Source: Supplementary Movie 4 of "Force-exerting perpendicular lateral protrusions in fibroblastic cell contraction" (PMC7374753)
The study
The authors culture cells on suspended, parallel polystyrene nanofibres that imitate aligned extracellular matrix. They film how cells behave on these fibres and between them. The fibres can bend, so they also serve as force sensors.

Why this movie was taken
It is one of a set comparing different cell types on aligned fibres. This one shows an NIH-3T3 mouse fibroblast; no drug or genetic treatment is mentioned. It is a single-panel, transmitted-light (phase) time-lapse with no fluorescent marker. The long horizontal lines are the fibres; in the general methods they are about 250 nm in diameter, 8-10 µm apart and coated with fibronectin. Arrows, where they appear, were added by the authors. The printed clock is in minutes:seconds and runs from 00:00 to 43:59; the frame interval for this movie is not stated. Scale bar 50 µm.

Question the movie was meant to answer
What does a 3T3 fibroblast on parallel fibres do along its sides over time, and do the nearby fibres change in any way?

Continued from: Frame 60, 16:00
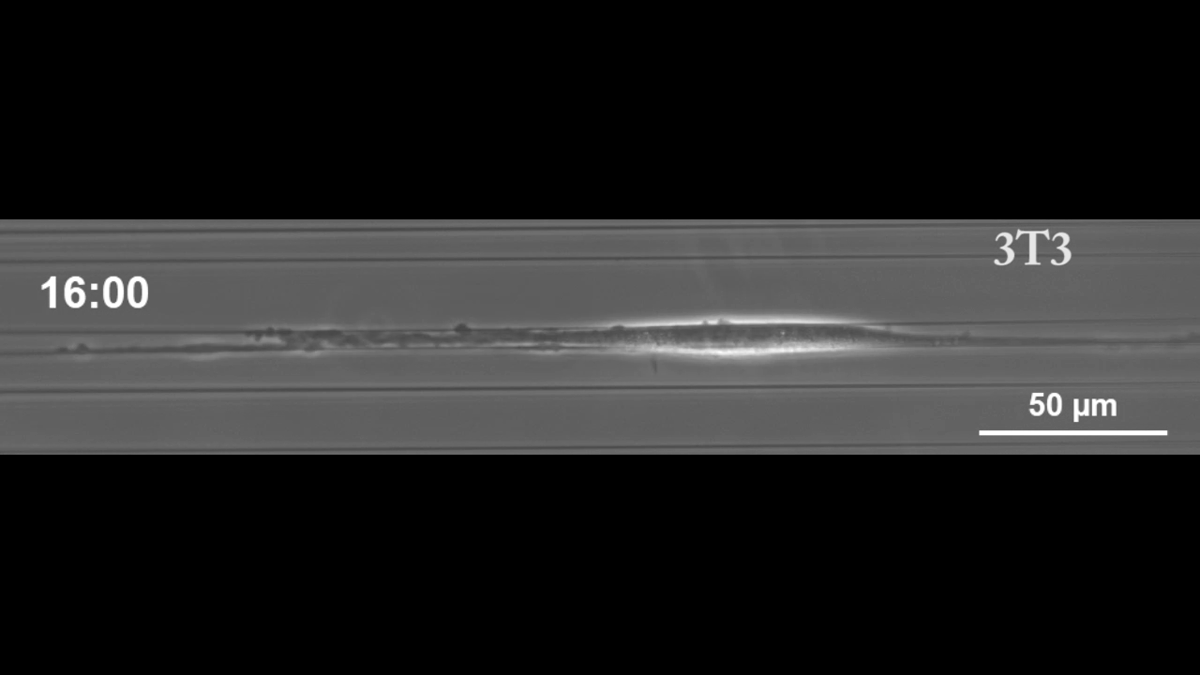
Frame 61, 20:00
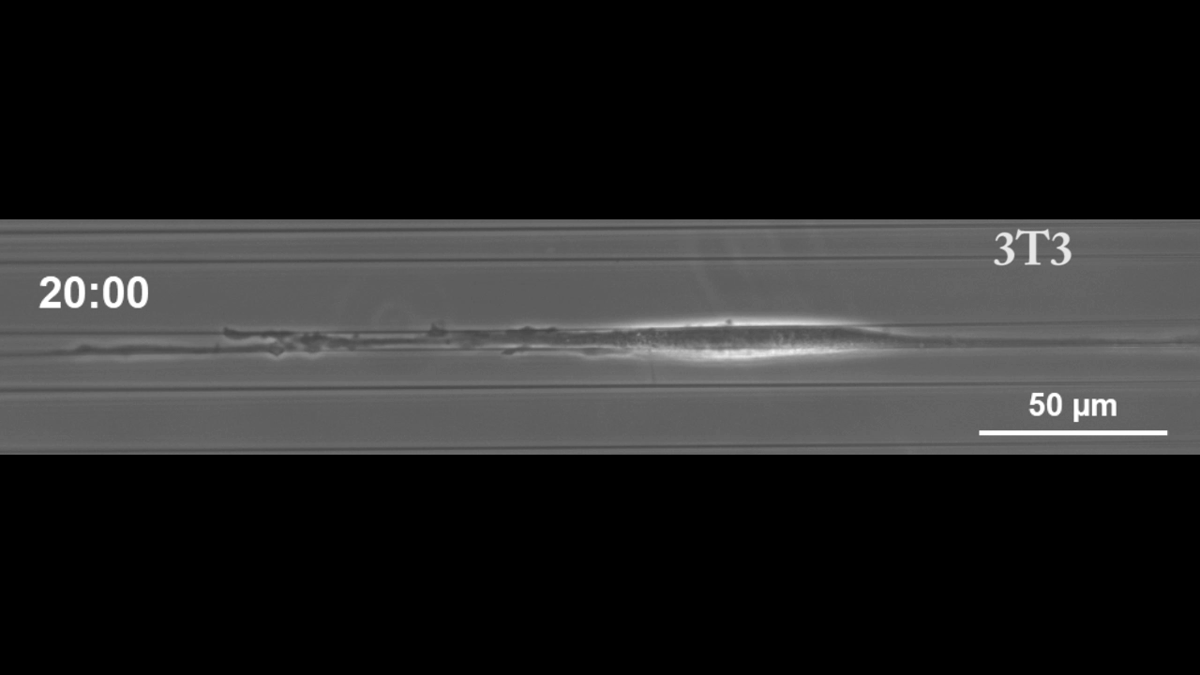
The fibroblast has probably made its first contact with the neighbouring fibre and begun to pull on it through a single thread. Where the sideways spike stood, a fainter, thinner thread now reaches nearly to that fibre. The fibre had held still to within about 0.1 µm for 16 minutes; it has now moved about 0.3 µm toward the cell along its whole visible length, and about 0.5 µm just beside the thread. The free fibre beyond it has hardly moved, and the upper held fibre has moved about 0.2-0.4 µm the opposite way. A bend that is greatest at the thread points to tension carried by it, probably from actomyosin pulling on a new integrin contact, rather than drift. The spike may have elongated and thinned, or been replaced.

The cell has also switched from reeling in its forked process to extending part of it again. The shorter branch's tip has moved about 6 µm outward along its fibre, while the longer branch has changed little in length, so my earlier suggestion that this is the trailing end no longer looks sound. Larger folds now line both held fibres near the fork, while the opposite process has become smooth. On the upper flank, two small bumps have been reduced to one clear one.

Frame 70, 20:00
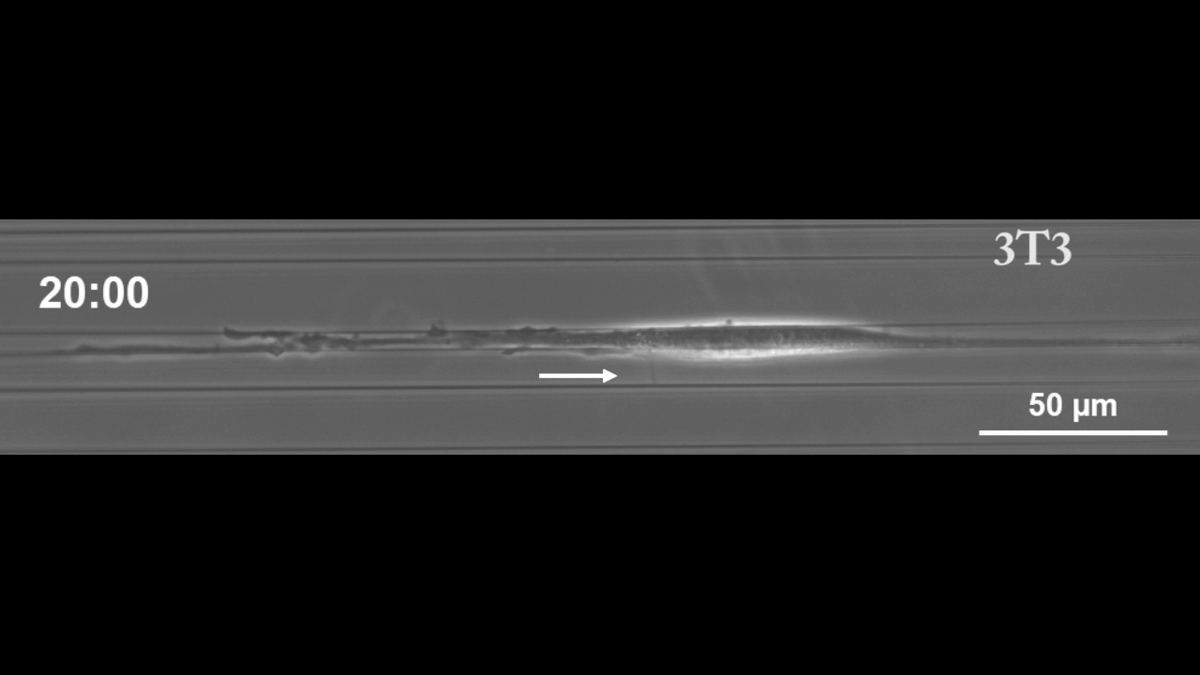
The fibroblast has not visibly changed: the clock still reads 20:00 and the branches, folds and body all match. The authors' arrow now points to the faint thread on the lower flank, which supports reading it as a real cell extension, though it does not show whether the earlier spike lengthened or was replaced.

The held view shows the thread crossing nearly the whole gap, its visible end within about 1 µm of the neighbouring fibre. A strand this thin is probably a small bundle of actin inside a tube of membrane, able to touch fibronectin before any broad sheet of cytoplasm follows. It rises beside a low swelling of cytoplasm that bulges past the lower held fibre, so it may have grown out of a membrane fold there. The fibre's slight inward bend is greatest beside the thread, so its tip has probably bound, with the last stretch too faint to see. In other cells, filopodia hold on to fibronectin only when myosin IIA at their base pulls through the actin core (PMC6689027). A similar pull would explain how a single thread bends a fibre here, though myosin is not reported in this movie.

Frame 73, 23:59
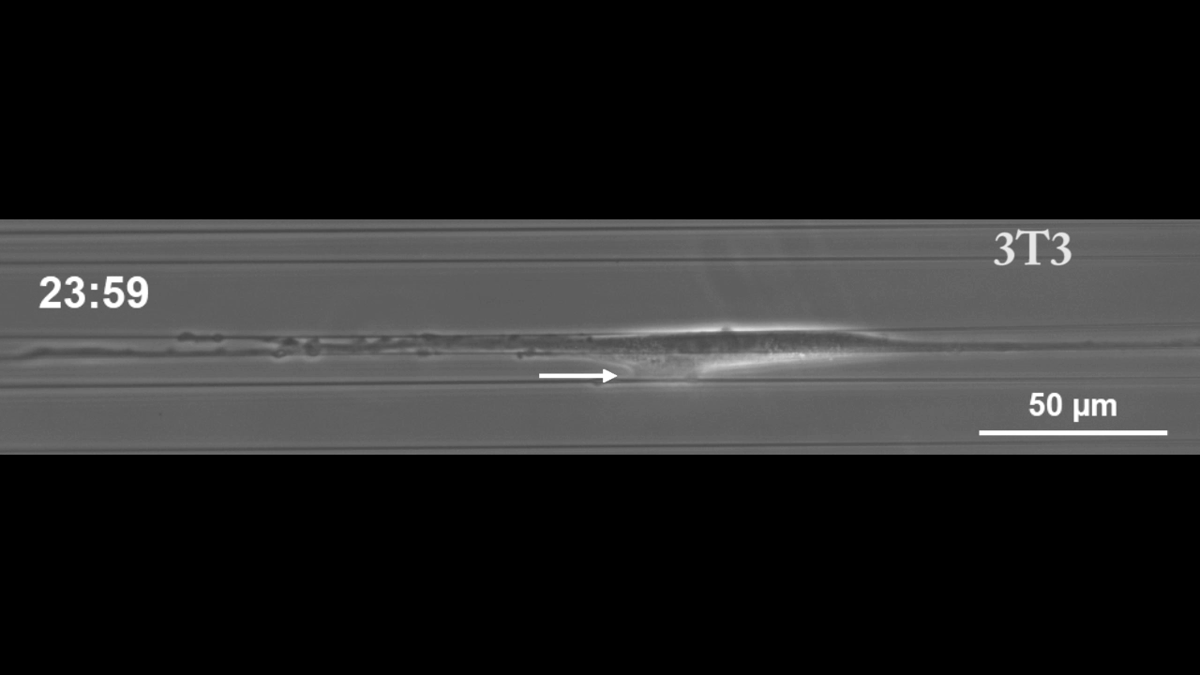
The fibroblast has widened its hold on the neighbouring fibre and is pulling on it much harder. Where the thin thread stood, a thin sheet of cytoplasm now fills the gap, tapering from the body to roughly 15-20 µm of contact along the fibre. The thread that was already bending the fibre probably served as the anchor, after which Rac- and Arp2/3-driven actin assembly could have widened it into a sheet. In embryonic fibroblasts spreading on fibronectin, adhesions along filopodia lengthen when an advancing lamellipodium overruns them (PMC4167701), and something similar may apply. The steps between are not seen, so a separate sheet could also have swept across.

The new fibre has moved about another 1.4 µm toward the cell, nearly 2 µm from rest near the contact, while the body has shifted about 1 µm toward it. Their opposite movements argue against drift and suggest actomyosin tension acting across the bridge. The sheet's inward-curved edge is also consistent with tension.

Both forked branches have meanwhile extended about 12 µm outward, which strengthens the case for this as the leading end, though the body has not clearly advanced along the fibres.

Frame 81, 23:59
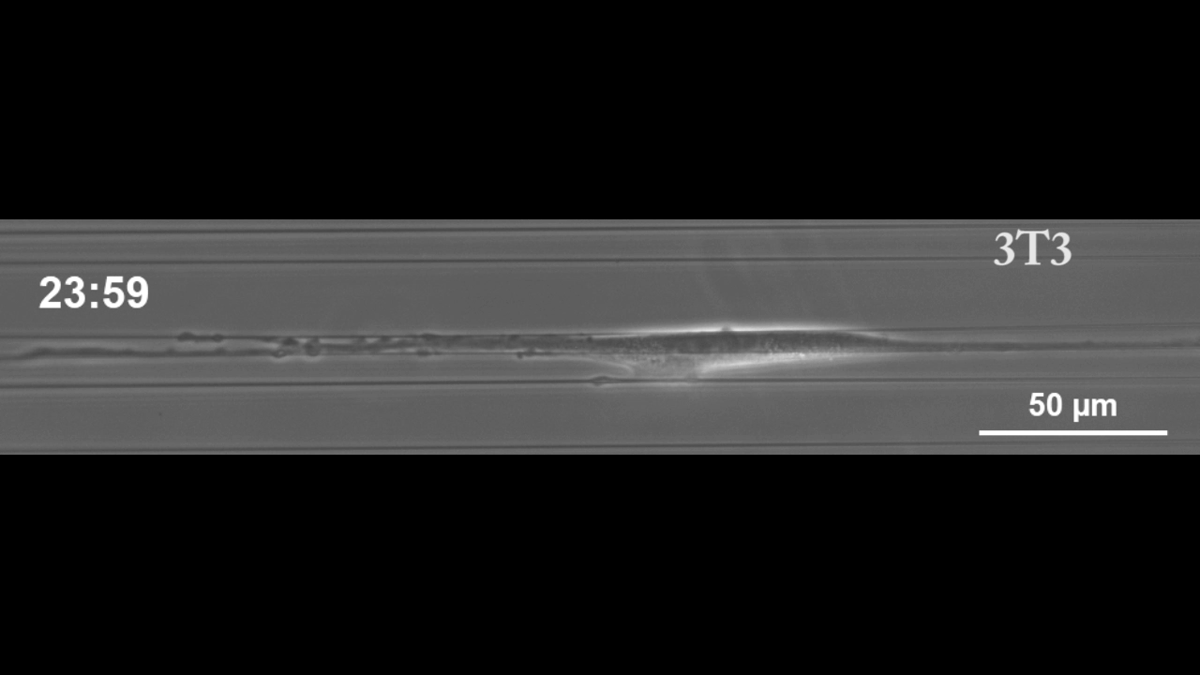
The fibroblast has not visibly changed: the clock still reads 23:59 and the sheet, body and branches all match. Only the authors' arrow has gone, so this moment cannot show whether the pull on the new fibre is growing.

Without the arrow, the foothold is easier to read. A spindle-shaped swelling, roughly 7-8 µm long, wraps the new fibre just beyond the sheet's curved edge on the forked-process side; its lower half was already visible beneath the arrow. It is probably cytoplasm that has passed through the bridge and is spreading along the fibronectin, with actin assembly pushing it outward. If so, the cell's footprint on this fibre is nearer 30 µm than the 15-20 µm of the sheet alone. A bead of material already on the fibre is less likely, given its position beside the sheet. The edge between swelling and body curves deeply inward, as expected of a free margin held taut by actomyosin between two anchor points.

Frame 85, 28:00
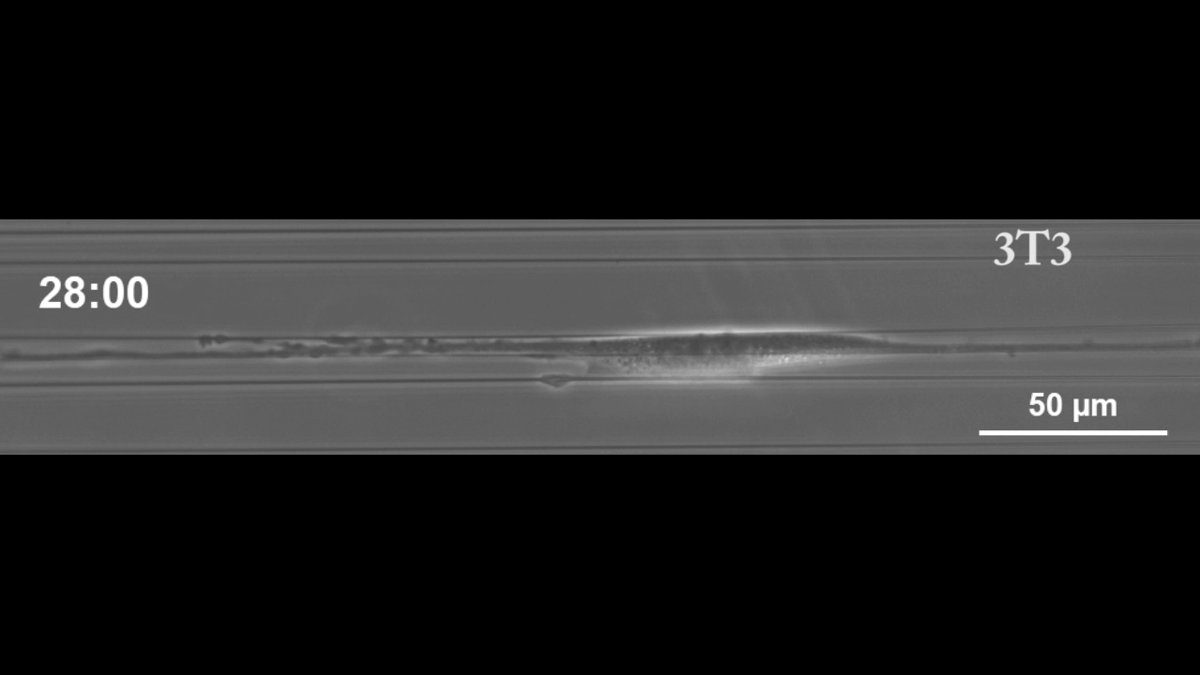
The fibroblast is turning its new foothold into a broad third attachment. The sheet and its swelling now occupy roughly 55 µm of the neighbouring fibre, about twice the earlier contact. The swelling has enlarged and moved about 11-12 µm toward the forked end, while the opposite margin has advanced about 15 µm, filling the formerly deep inward curve. Growth in both directions, with granular cytoplasm entering the bridge, supports active spreading over a stray bead on the fibre. Probably new integrin contacts sustain Rac-driven actin assembly at both ends.

The new fibre has moved roughly another 0.5 µm toward the cell, as the body has shifted similarly toward it, so actomyosin is probably pulling across more adhesions.

Elsewhere, the body's upper bump has flattened. The shorter branch has retracted about 5 µm, while the longer one reaches the edge of view, so the forked end is not advancing uniformly and the leading-end case weakens.

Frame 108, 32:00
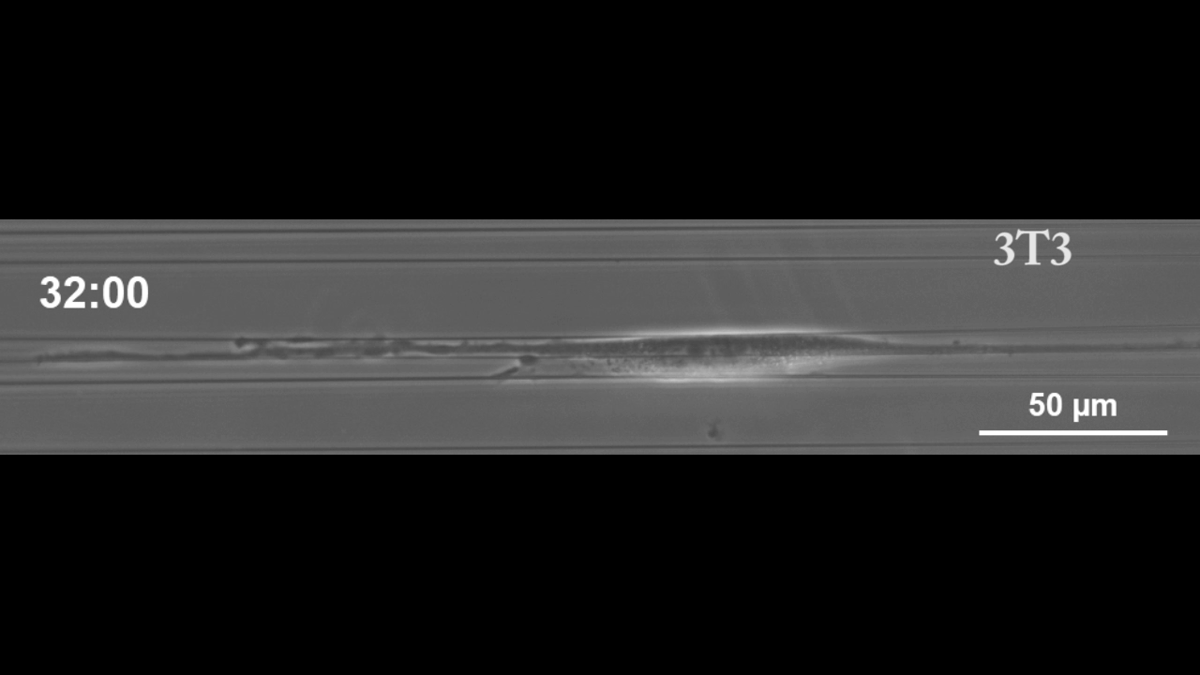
The fibroblast is broadening its third attachment on both sides. Toward the unforked end, the sheet's margin has advanced about 8 µm along the new fibre, probably because new integrin contacts keep sustaining actin assembly. Toward the forked end, thin, partly granular cytoplasm now appears to fill the gap for nearly 20 µm beyond its earlier curved margin, covering the stretch where the spindle-shaped swelling sat. The swelling can no longer be told apart and has probably been overrun by the sheet, although it may have lifted off as the sheet arrived. The new margin is marked by a dark knob on the lower held fibre and an oblique strand, about 10 µm long, that meets the new fibre roughly 15 µm beyond the swelling's old position. The strand may be the sheet's thickened leading edge, or a second probe that the sheet has filled in behind. The footprint is now about 80 µm.

The new fibre has drawn inward about another 0.5 µm and the upper held fibre about 0.3 µm the opposite way, consistent with continued actomyosin tension across the bridge.

Both forked branches have meanwhile retracted by about 10 µm, as the body's far flank smoothed. The cell may be redirecting membrane and actin toward the bridge, though this is only a correlation.

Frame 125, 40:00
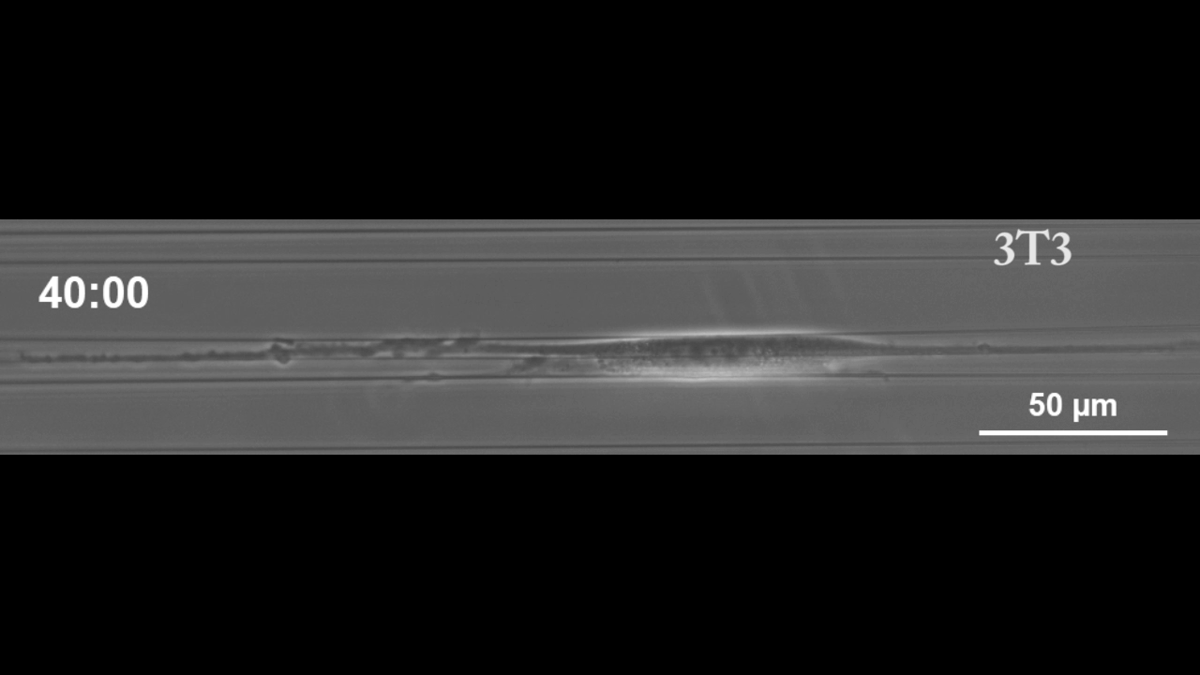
The fibroblast is lengthening its third attachment in both directions along the new fibre. Toward the forked end, the foot of the oblique strand spread outward by roughly 12 µm by about 36 minutes and about as much again by 40, becoming a thin swelling on the fibre while cytoplasm near the strand's knob grew more diffuse. Between the held fibres and the new one, the sheet's margin behind this foot hardly moved, so a thin layer is running ahead of the bulk of the cytoplasm. Such repeated gains suggest active protrusion: each new grip on fibronectin probably sustains actin assembly along the fibre. Toward the unforked end, a small wedge of cytoplasm appeared at the sheet's margin, then flattened into a thin tip about 10 µm further on.

The new fibre stays bent toward the cell without clearly bending further, so contraction and fibre stiffness may be near balance.

Meanwhile the shorter branch drew back about 11 µm, then stalled as a compact knob, while the longer one extended out of view and partly returned, now beaded. The branches are thus still remodelling independently, and the body has not clearly moved.

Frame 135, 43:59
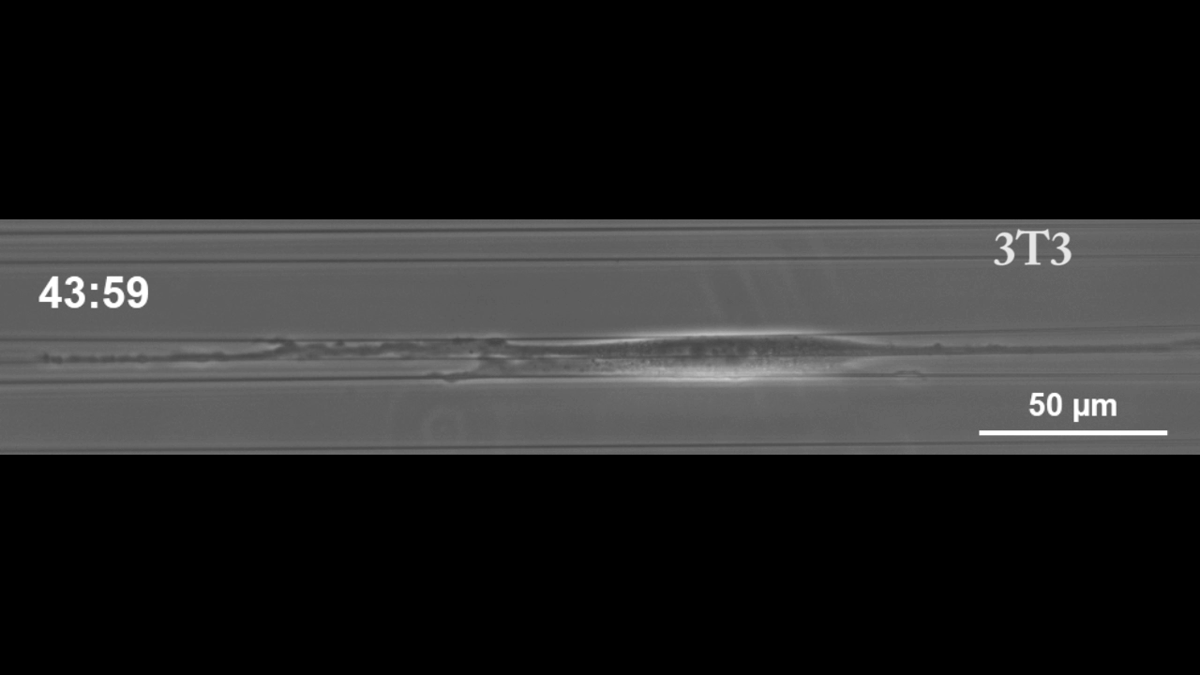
The fibroblast is reinforcing its third attachment, as the bulk of the bridge catches up with its thin forward layer. Toward the forked end, the sheet's margin between the held fibres and the new one has advanced about 9 µm, and denser cytoplasm now fills the stretch where the oblique strand and its knob had marked the edge. The thin swelling beyond has become a compact foot continuous with this bridge, while its outer end has gained no ground. Actin assembly and cytoplasmic flow are probably filling in behind adhesions already made. Toward the unforked end, the thin tip has advanced about another 10 µm and carries a small raised fold, probably a ruffle.

The new fibre remains bent toward the cell without clear further deflection, consistent with contraction and fibre stiffness staying near balance.

The compact knob on the shorter branch has flattened into a smoother edge between the held fibres, while the longer branch has drawn back about 6 µm. The body has not clearly moved, so over these 44 minutes the cell has visibly broadened its grip sideways rather than migrated.

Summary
This fibroblast hangs between two fibronectin-coated fibres, presumably gripping them through integrin adhesions and staying taut through actomyosin contraction. From 00.00 to 16:00 its membrane bumps and short spikes turned over within minutes, and its forked branches shortened, while the neighbouring fibres stayed straight. A spike reached about two-thirds of the way to the nearest free fibre by 16:00. By 20:00 a fainter thread spanned nearly the whole gap, and that fibre had already bent slightly toward the cell, most of all beside the thread. By 23:59 a cytoplasmic sheet bridged the gap and the fibre had been pulled much further.

The attachment then spread both ways. A swelling ran ahead of the sheet along the fibre, the sheet had apparently covered its position by 32:00, and a thin forward layer was again being followed by denser cytoplasm at 43:59. The final footprint spans roughly 130 µm, though continuous adhesion is not proven. Actin assembly sustained by new integrin contacts probably drove this spreading. The branches retracted and re-extended separately, but the body did not clearly migrate. The cell widened its hold instead.

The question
The fibroblast repeatedly extends short-lived bumps and spikes from its sides, then bridges to a neighbouring fibre and spreads along it. That fibre bends toward the cell. The movie answers both parts clearly for this one cell, but the mechanism only partly. Near the contact, the fibre lay within 0.1 µm of rest up to 16:00, then moved inward by about 0.5 µm at 20:00, 1.9 µm at 23:59, 2.5 µm at 28:00 and 3 µm at 32:00, and only about 0.2 µm more by 43:59. The upper held fibre shifted 2-2.5 µm the opposite way. More distant fibres moved by less than about 0.8 µm, so drift cannot account for the pull, although it makes the absolute values uncertain by several tenths of a micrometre. The thread's conversion into a sheet falls between 20:00 and 23:59 and is not seen. Force cannot be calculated from these frames alone.

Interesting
1. The fibre was already bending when only a thread spanned the gap, before any sheet was visible. A single thin probe may therefore carry tension, and that tension may help it mature. Confidence is high for the displacement, moderate that the thread caused it, and low for the maturation step. Filming every few seconds with labelled actin, integrin and myosin, with separate formin, Arp2/3 and myosin inhibition, would show whether a loaded thread must precede the sheet.

2. The attachment kept lengthening after about 32:00 without clear further bending. Contraction may have balanced fibre stiffness, or the later extensions may bear little load. Confidence in the plateau is moderate to high, in its cause low. Labelled paxillin and myosin with finer deflection tracking, fibres of different stiffness, and blebbistatin could separate these.

3. The cell bridged only the narrower gap, about 10 µm against about 18 µm on its other side, where bumps stayed low. Protrusion reach may decide which fibre is captured. Confidence is low, with one cell and one bridge. Varying fibre spacing and counting probes and captures would test it.

